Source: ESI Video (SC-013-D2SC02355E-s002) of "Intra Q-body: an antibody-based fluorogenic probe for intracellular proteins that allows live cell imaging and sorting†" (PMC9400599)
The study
The authors build a "Q-body", an anti-p53 antibody fragment (Fab) carrying two TAMRA dyes, designed to be quenched when unbound and to fluoresce when bound to p53. They deliver it into living human cancer cells by electroporation and test it as a p53 probe.

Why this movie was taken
It belongs to the time-lapse confocal test of the probe in living HCT116 p53+/+ human colon cancer cells. Cells recovered for about 9 h after electroporation before imaging. The experiment included non-treated cells and cells given 12 µM nutlin-3a (an MDM2 inhibitor); after 16 h the nutlin-3a medium was replaced with fresh nutlin-3a or 6 µM cisplatin. The file has no treatment label; continuous nutlin-3a is most likely but not certain. Single panel: red, TAMRA (Q-body); grey, DIC. Stacks of five sections 2.5 µm apart were acquired and a representative section is probably shown. Frame interval not stated. Scale bar 20 µm.

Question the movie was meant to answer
Does the Q-body signal in living cells change over time, and if so how and where in the cells?

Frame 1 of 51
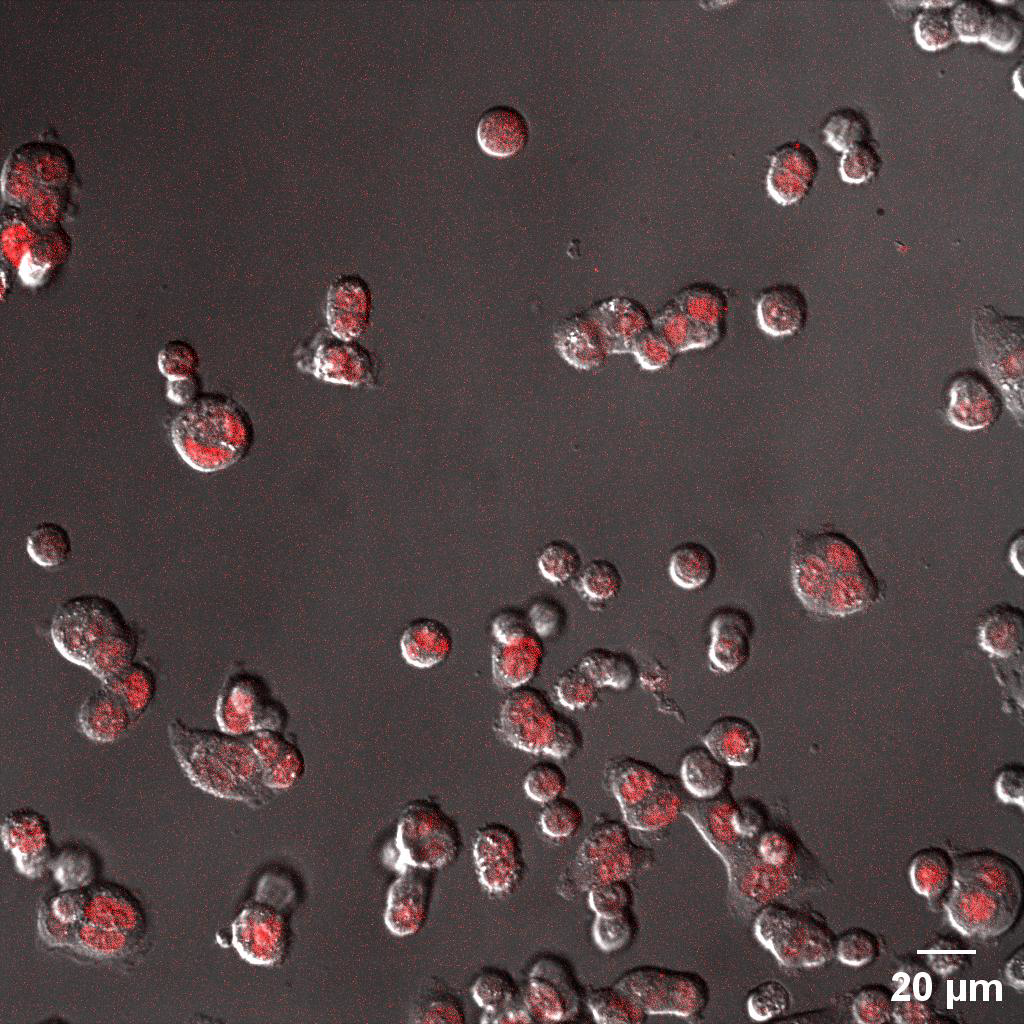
These HCT116 cells carry wild-type p53, a transcription factor that responds to stress by driving growth-arrest and death genes. Normally MDM2 ubiquitinates p53 and sends it to the proteasome, keeping its level low. Nutlin-3a occupies MDM2's p53-binding pocket, so in treated cells p53 escapes destruction and builds up, mainly in the nucleus. The electroporated Q-body should report this: in free Fab, the TAMRA dyes are quenched by nearby tryptophans and by each other, and p53 binding should release them. The movie tests whether that signal rises, and where.

About 9 h after electroporation, many cells are still round and loosely attached, singly or in small clumps, while a few have spread, which suggests incomplete recovery of adhesion. Most already carry TAMRA signal, concentrated in rounded, nucleus-like compartments with darker patches that may be nucleoli; the surrounding cytoplasm is dimmer. Some larger bodies hold two or three such compartments, either multinucleate cells or tightly packed neighbours. Brightness differs widely between cells, probably through uneven probe delivery, p53 level or focal height.

The nuclear pattern fits Q-body bound to p53, but one frame cannot exclude incompletely quenched Fab that entered the nucleus, since a Fab (about 50 kDa) is near the passive limit of nuclear pores.

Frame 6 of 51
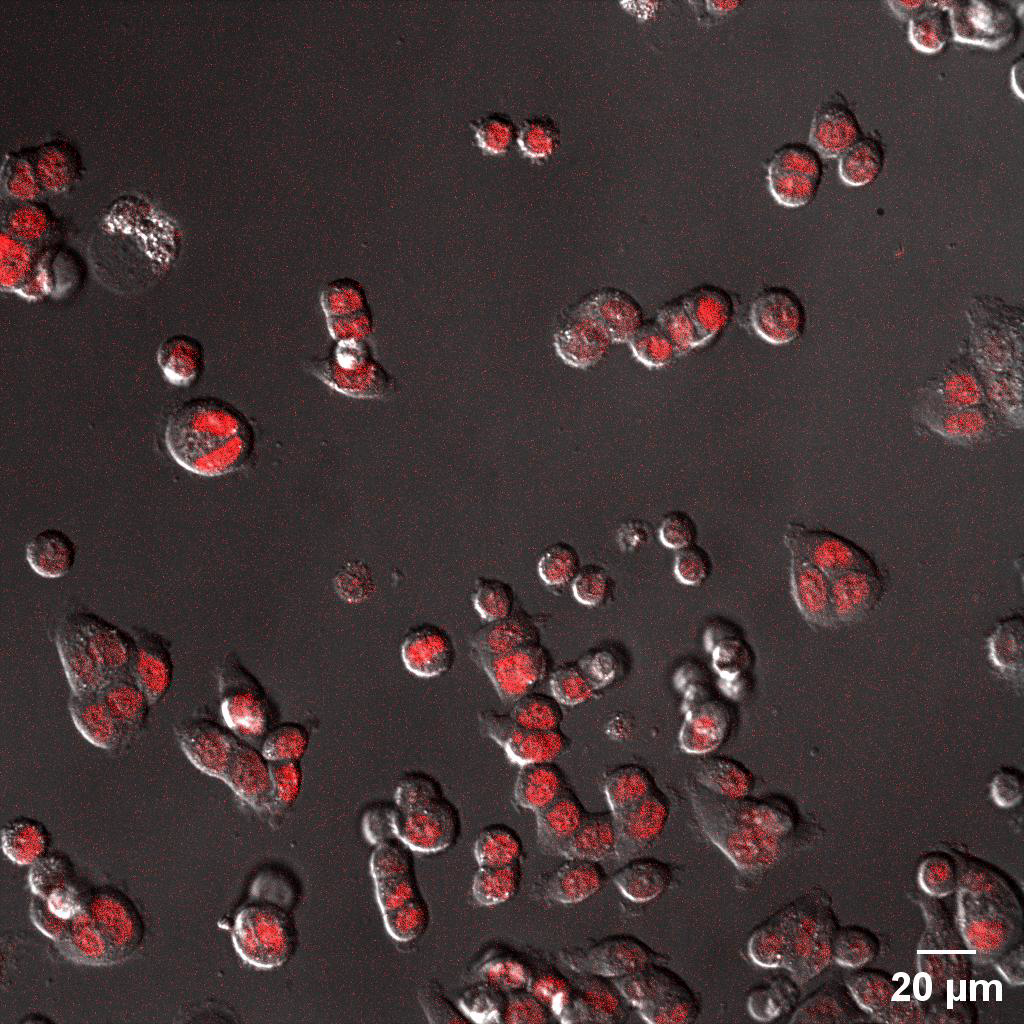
The cells are regaining adhesion and still cycling while Q-body signal builds up in their nuclei. Nuclear TAMRA rises by about a third in nuclei followed from frame to frame, with sharper nuclear edges and dark nucleolus-like patches. Flattening brings nuclei into the section and could contribute, but the large round cell with two nuclei also brightens by about 40% without spreading, so focus alone is unlikely. More p53 bound to probe would fit, as would slow nuclear entry of the Fab.

At least two cells divide. The isolated round cell that earlier carried signal throughout its body was probably mitotic, so not all rounding reflected poor adhesion. It soon becomes two daughters with concentrated signal, and another round cell follows. Nuclear envelope breakdown would mix the contents, and daughters would then regain nuclear probe, perhaps carried in with p53. These divisions show that any p53 response has not yet arrested every cell.

A vesiculated, ballooned cell drifts in with one compact labelled patch, probably its nucleus, and loses nearly all of it within a frame. Membrane rupture would release the Fab this way, so it is probably dying.

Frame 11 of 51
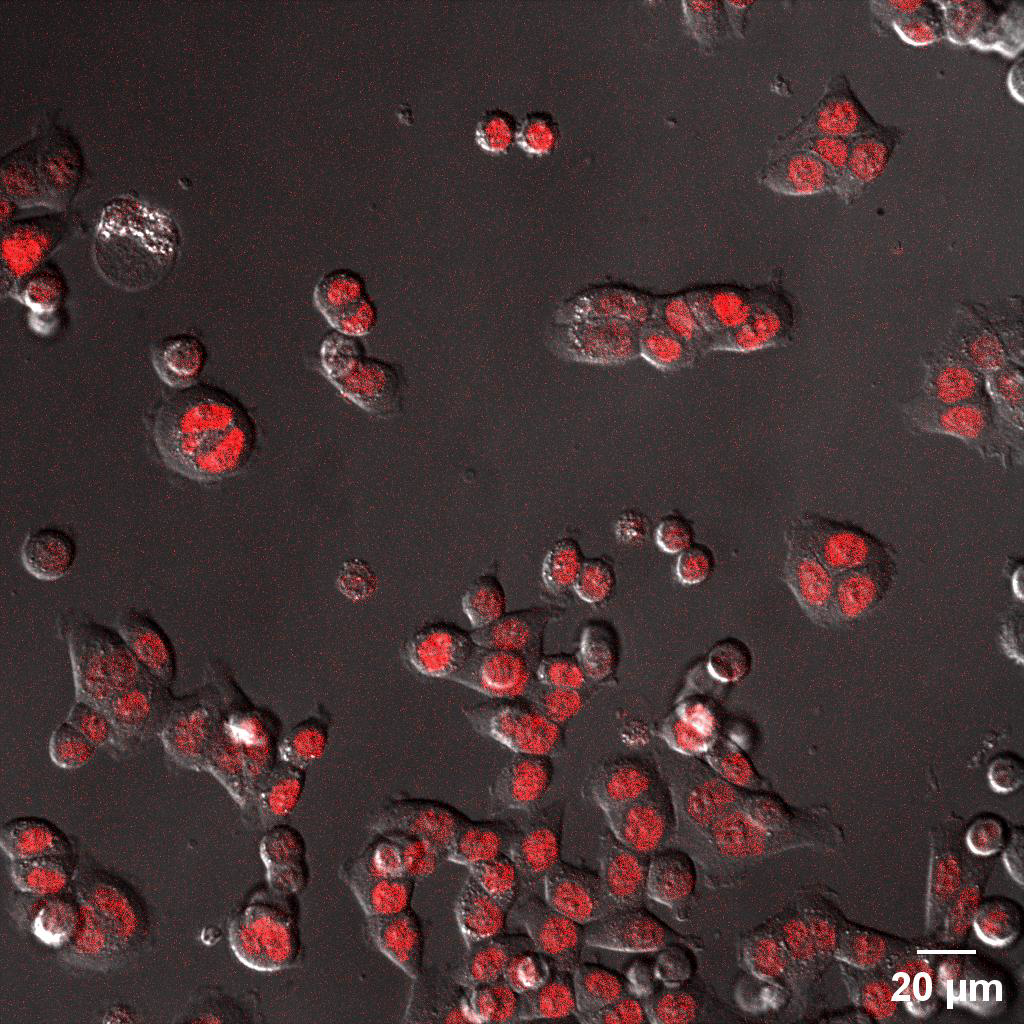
The cells are re-forming an epithelial layer while their nuclei keep a strong Q-body signal that rises modestly in many of them. Clumps flatten and join: a compact group becomes a spread four-nucleus island, a lone round cell fuses its border with a neighbouring chain, and the lower groups merge. Integrin adhesion and cadherin junctions are probably being rebuilt. Thinning sharpens nuclear contrast, but small pairs that stay round also brighten, so flattening is not the whole explanation.

Division continues. In the lower-left cluster, a cell with a labelled nucleus rounds up, its TAMRA becomes dim and diffuse, and two daughters with nuclear signal soon follow; a floating round cell nearby also becomes a pair. Passive Fab entry alone would even out concentrations, so reconcentration suggests nuclear binding or import with p53, although nonspecific binding remains possible. Any p53 arrest is still incomplete. The ballooned cell stays nearly unlabelled.

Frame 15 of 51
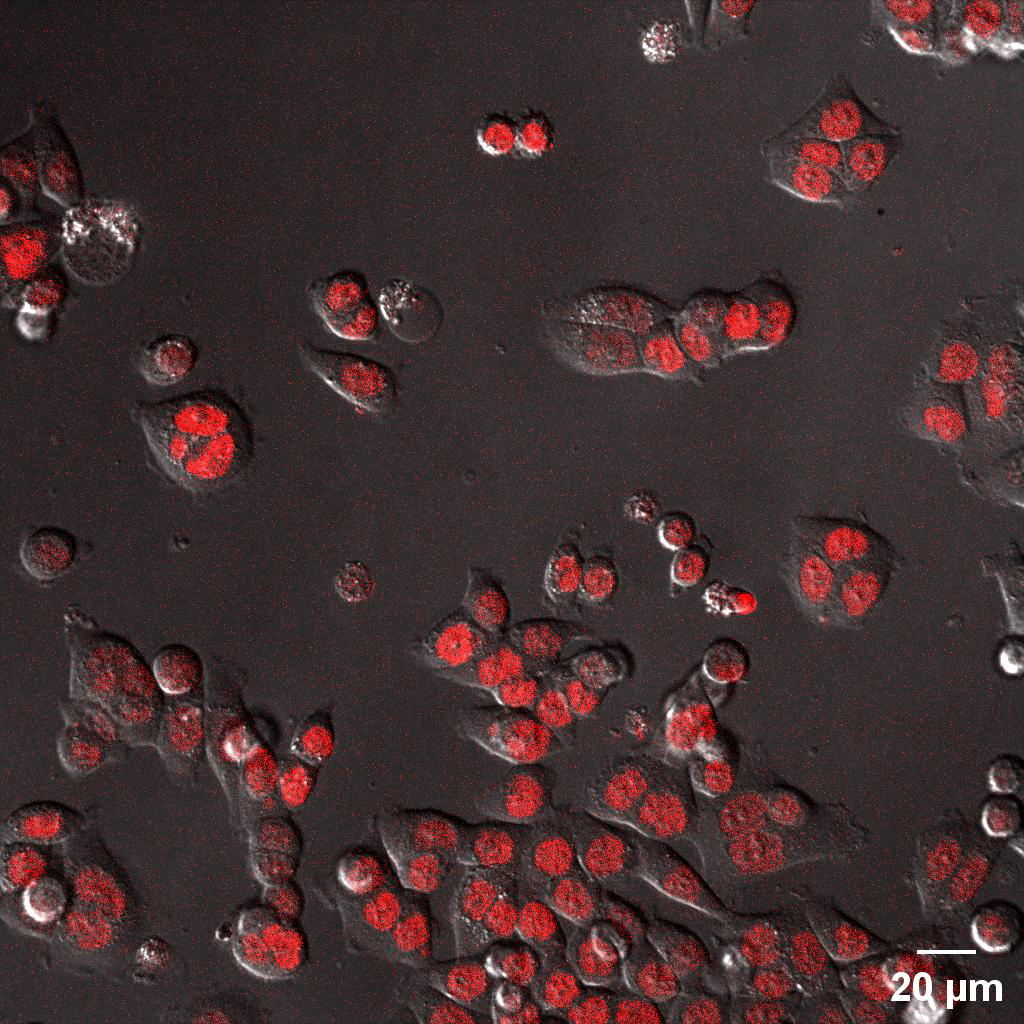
The cells keep closing into a sheet while nuclear Q-body signal largely holds, with little further rise. In the lower group a dim round cell stretches into a spindle whose nucleus is now clearly labelled, and the large multinucleate cell begins to spread without losing signal. Bright and dim nuclei persist side by side in the elongated island, so each cell's probe dose or p53 level probably sets its brightness more than focus does.

Division continues: in the lower-left cluster a cell rounds up with TAMRA spread throughout its body, as expected once the nuclear envelope has broken down.

Some cells die. The weakly labelled round cell beside a spreading neighbour is replaced by a ballooned, vesiculated body almost without signal, probably the same cell swelling and leaking its contents. By contrast, a floating remnant that has just appeared carries an intensely bright compact lump. Condensed or nonspecifically bound probe could explain it, so brightness in dead cells should not be read as p53.

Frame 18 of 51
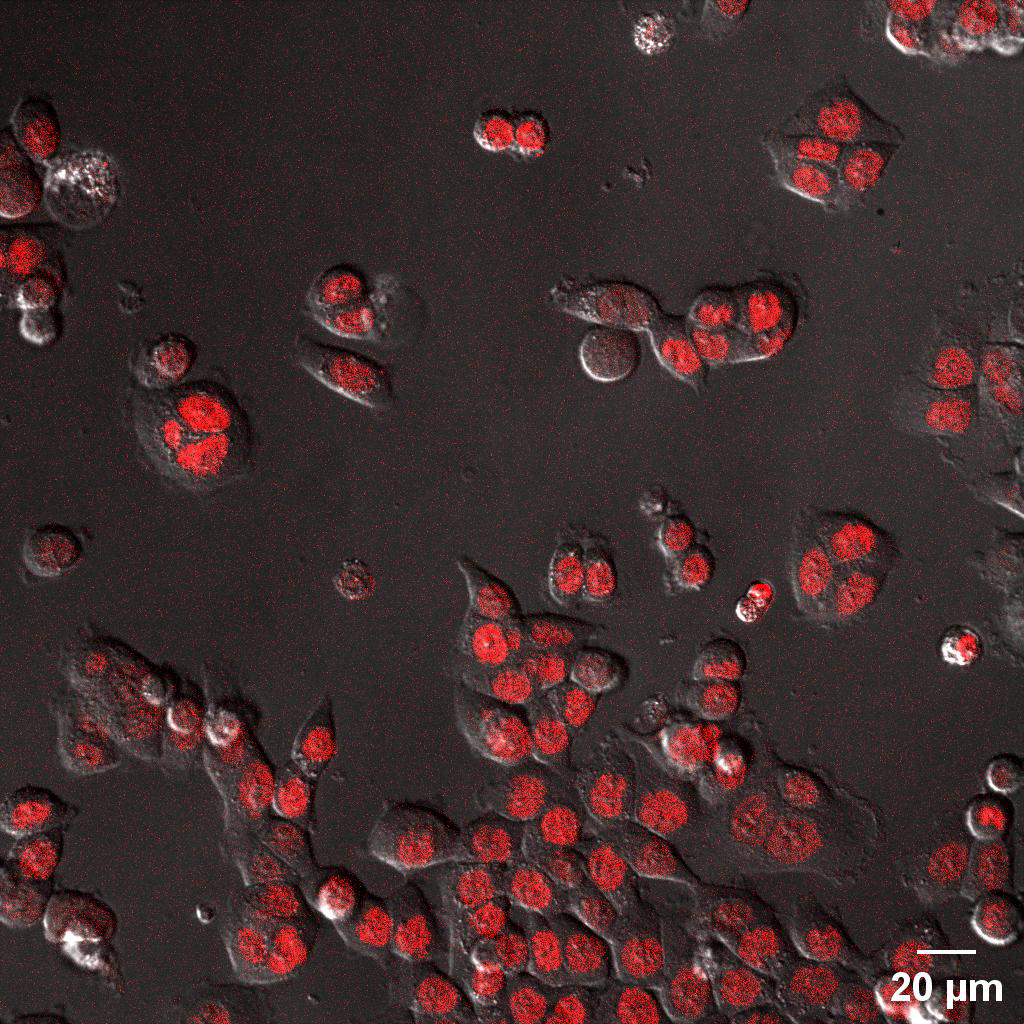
The cells are still passing through mitosis, and the Q-body is redistributed each time. One of the two dim cells at the end of the elongated island retracts and rounds up, and its nuclear TAMRA becomes faint and uniform, as expected when the nuclear envelope breaks down. The cell that had rounded in the lower-left cluster becomes two daughters, and at least one has nuclear signal again within about two frames. Free Fab leaking back would only even out between nucleus and cytoplasm, so renewed concentration favours import with p53 or retention by a nuclear partner, though it does not identify p53 as that partner. The round cell above the central cluster now shows a nucleus beside a second labelled cell; that neighbour was already there, so both probably settled into focus without dividing.

In the lower-left group, a large cell with several nuclear profiles rounds into one big, diffusely labelled sphere, then changes shape. A polyploid cell was probably attempting division; the outcome is not yet clear.

Interphase nuclei stay roughly constant in brightness. Death continues too: the ballooned body beside the small pair fades to a ghost, while a second shrunken floating cell shows a bright compact lump, probably apoptotic condensation.

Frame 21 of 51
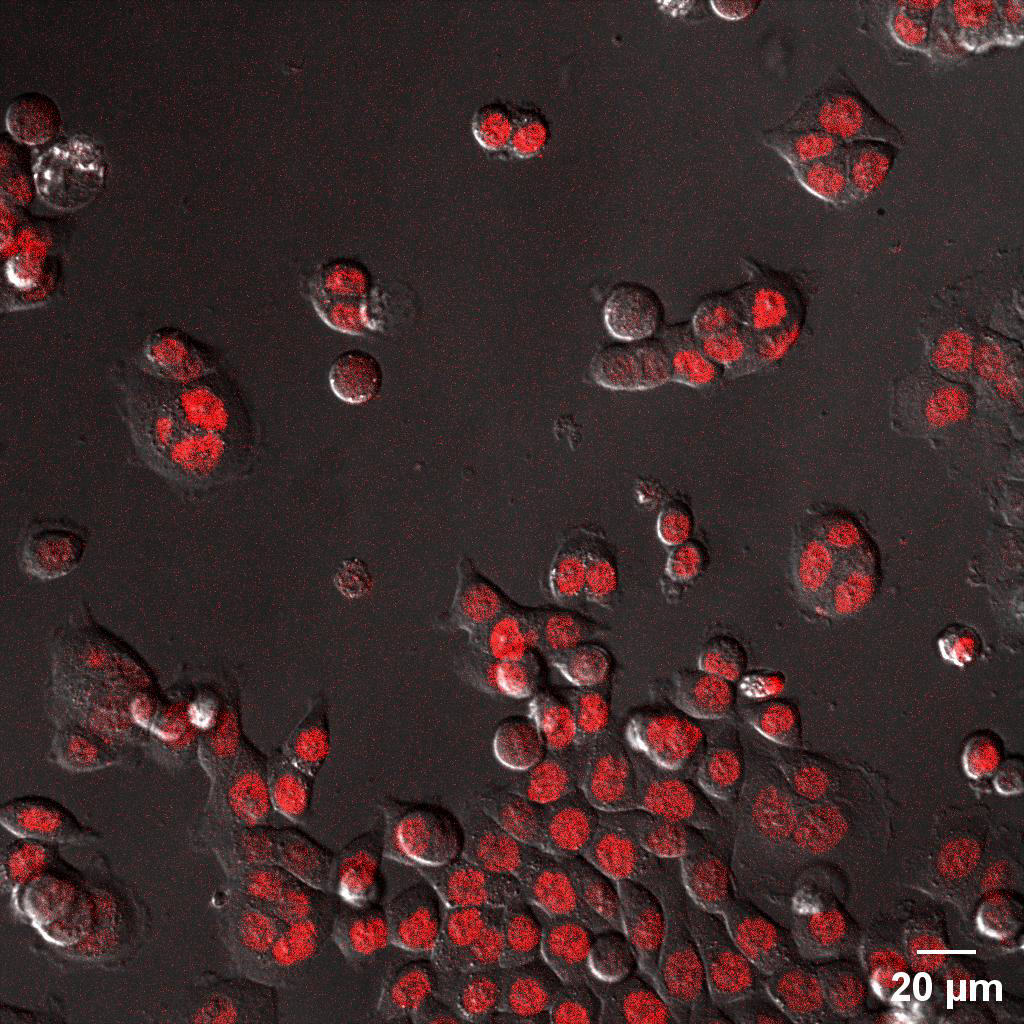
The cells are entering mitosis at several sites while interphase nuclei hold steady Q-body signal. The dim round cell beside the elongated island completes the division suspected earlier: it cleaves into two daughters that flatten and regain faint nuclear TAMRA. Its dim neighbour meanwhile retracts into a sphere. Because the probe cannot be resynthesised, daughters share their mother's Q-body, so a dim mother giving dim daughters fits probe dose as a source of the varied brightness.

The isolated spindle cell stays spread, then rounds abruptly, its nuclear signal becoming diffuse; a large cell at the central cluster's edge does the same. In the three-nucleus island, one cell rounds, appears to cleave, and settles back, so this was not a single multinucleate cell.

Such frequent division weakens the case for strong p53 arrest, as nutlin usually causes in HCT116, though an early response or untreated cells would both fit. The large lower-left cell becomes lobed and then spreads again as one mass with several dim nuclear profiles, so it has probably left mitosis without separating its daughters.

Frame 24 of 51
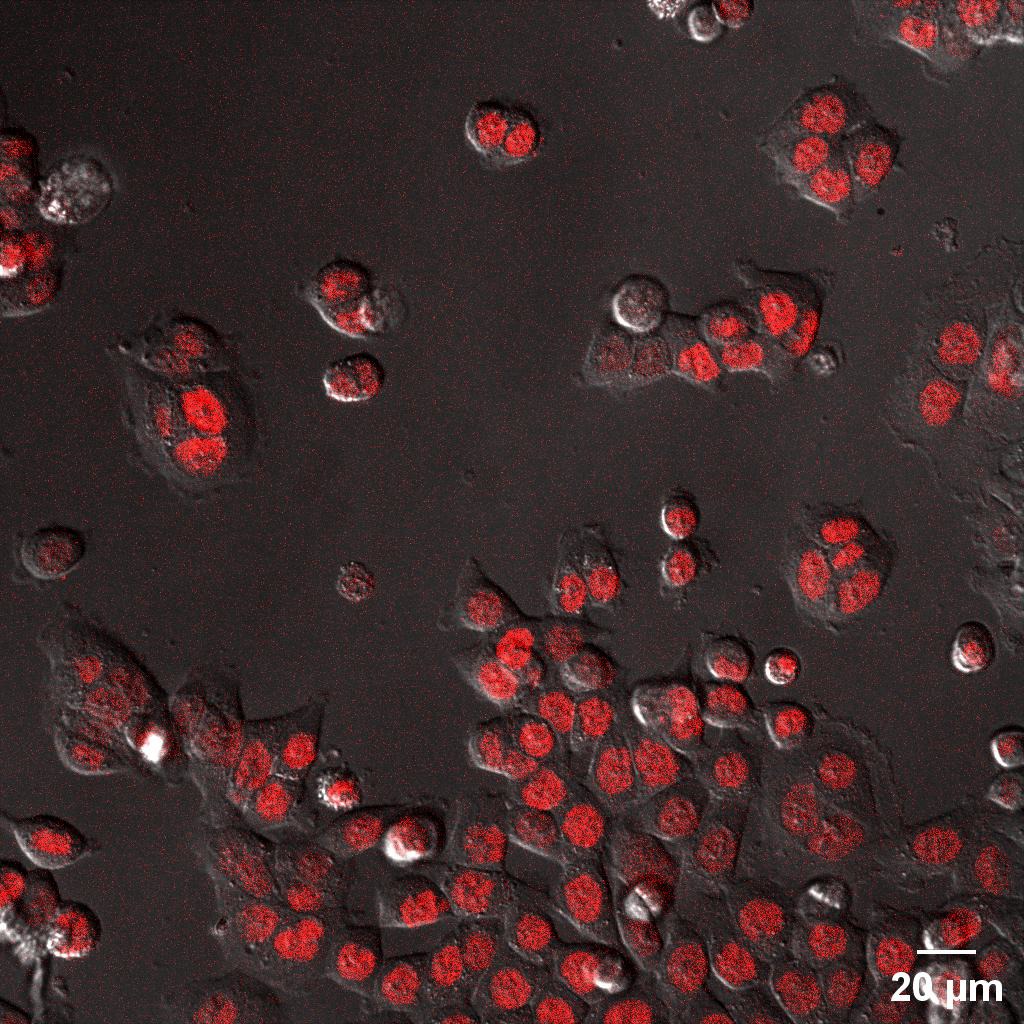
The cells are completing the mitoses seen earlier, and the Q-body is returning to nuclei soon after cleavage. The isolated rounded cell pinches in two, and within about two frames its paired daughters show nuclear TAMRA. The round cell at the central cluster's edge does the same, its daughters settling into the sheet, and another cell within the sheet rounds and cleaves. The dim daughters beside the elongated island have flattened, but their round neighbour stays a sphere without cleaving, so it may be delayed in mitosis or failing to reattach. A fourth nucleus now visible in the three-nucleus island supports the earlier cleavage there.

The large lower-left cell stays spread around several dim nuclear profiles, then contracts within a frame into tight labelled lobes with debris. It probably failed to divide and is now beginning to die. The floating remnant with the bright lump drifts against the sheet, its lump now dimmer, as if its membrane were starting to leak.

Interphase nuclei barely change in brightness, so Q-body signal seems to have plateaued, and ongoing division still argues against complete p53 arrest.

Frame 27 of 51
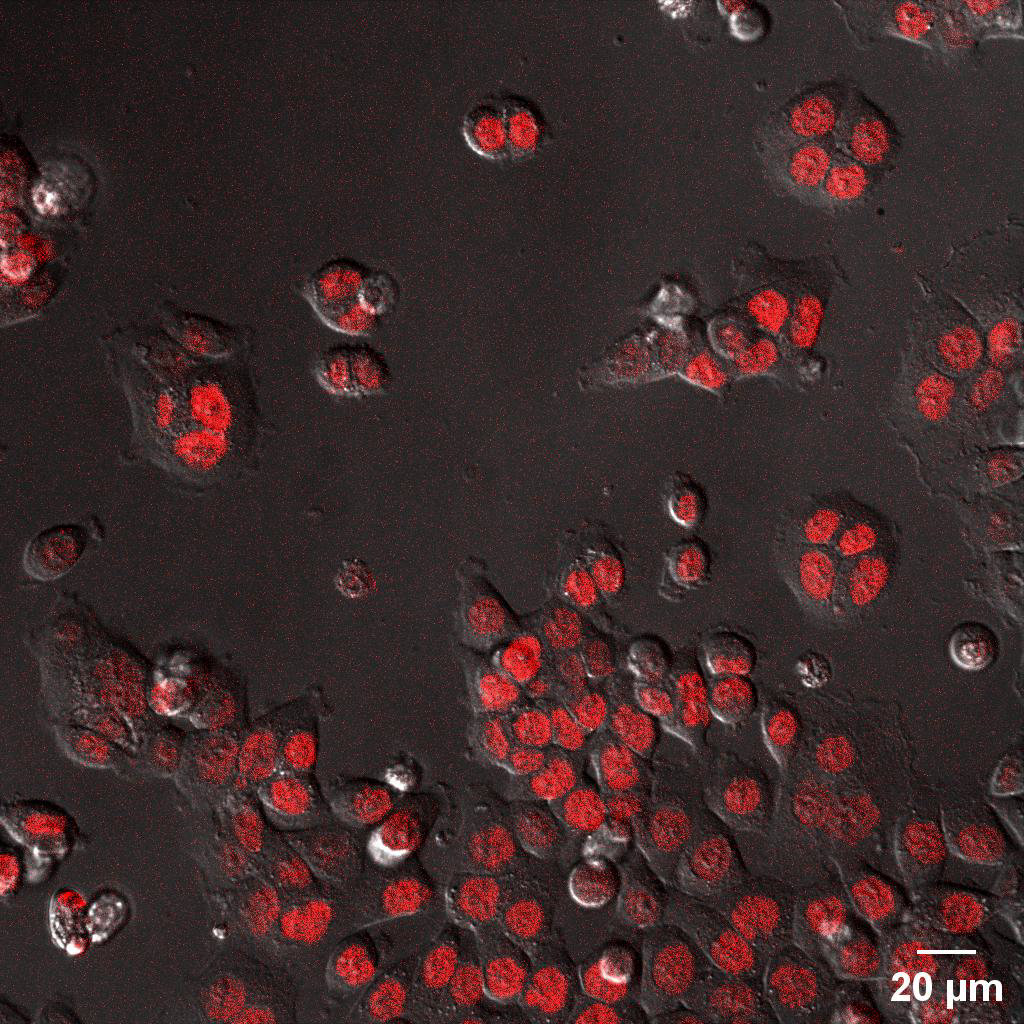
The cells are still dividing inside the sheet while more of the loosely attached ones die, and surviving nuclei hold their Q-body signal. At the central cluster's edge, a pale rounded cell pinches into two daughters, the lower already showing nuclear TAMRA. Deeper in the sheet, a second cell cleaves, and its neighbour rounds up with signal still concentrated for about two frames before becoming a dim, uniform sphere. That order fits prophase rounding, with the probe released only when the nuclear envelope breaks down. The sphere beside the elongated island finally becomes irregular; late cleavage or collapse would both fit.

The bright-lumped floating remnant beside the sheet turns granular and loses most of its signal within a frame. This fits secondary necrosis, in which an apoptotic cell that no phagocyte clears finally ruptures, letting the Fab leak out. The large lower-left cell that left mitosis undivided breaks into bodies around bright lumps, resembling apoptosis after failed division. Cell loss could reflect p53 activity, drug treatment or electroporation damage, and steady interphase brightness does not separate these.

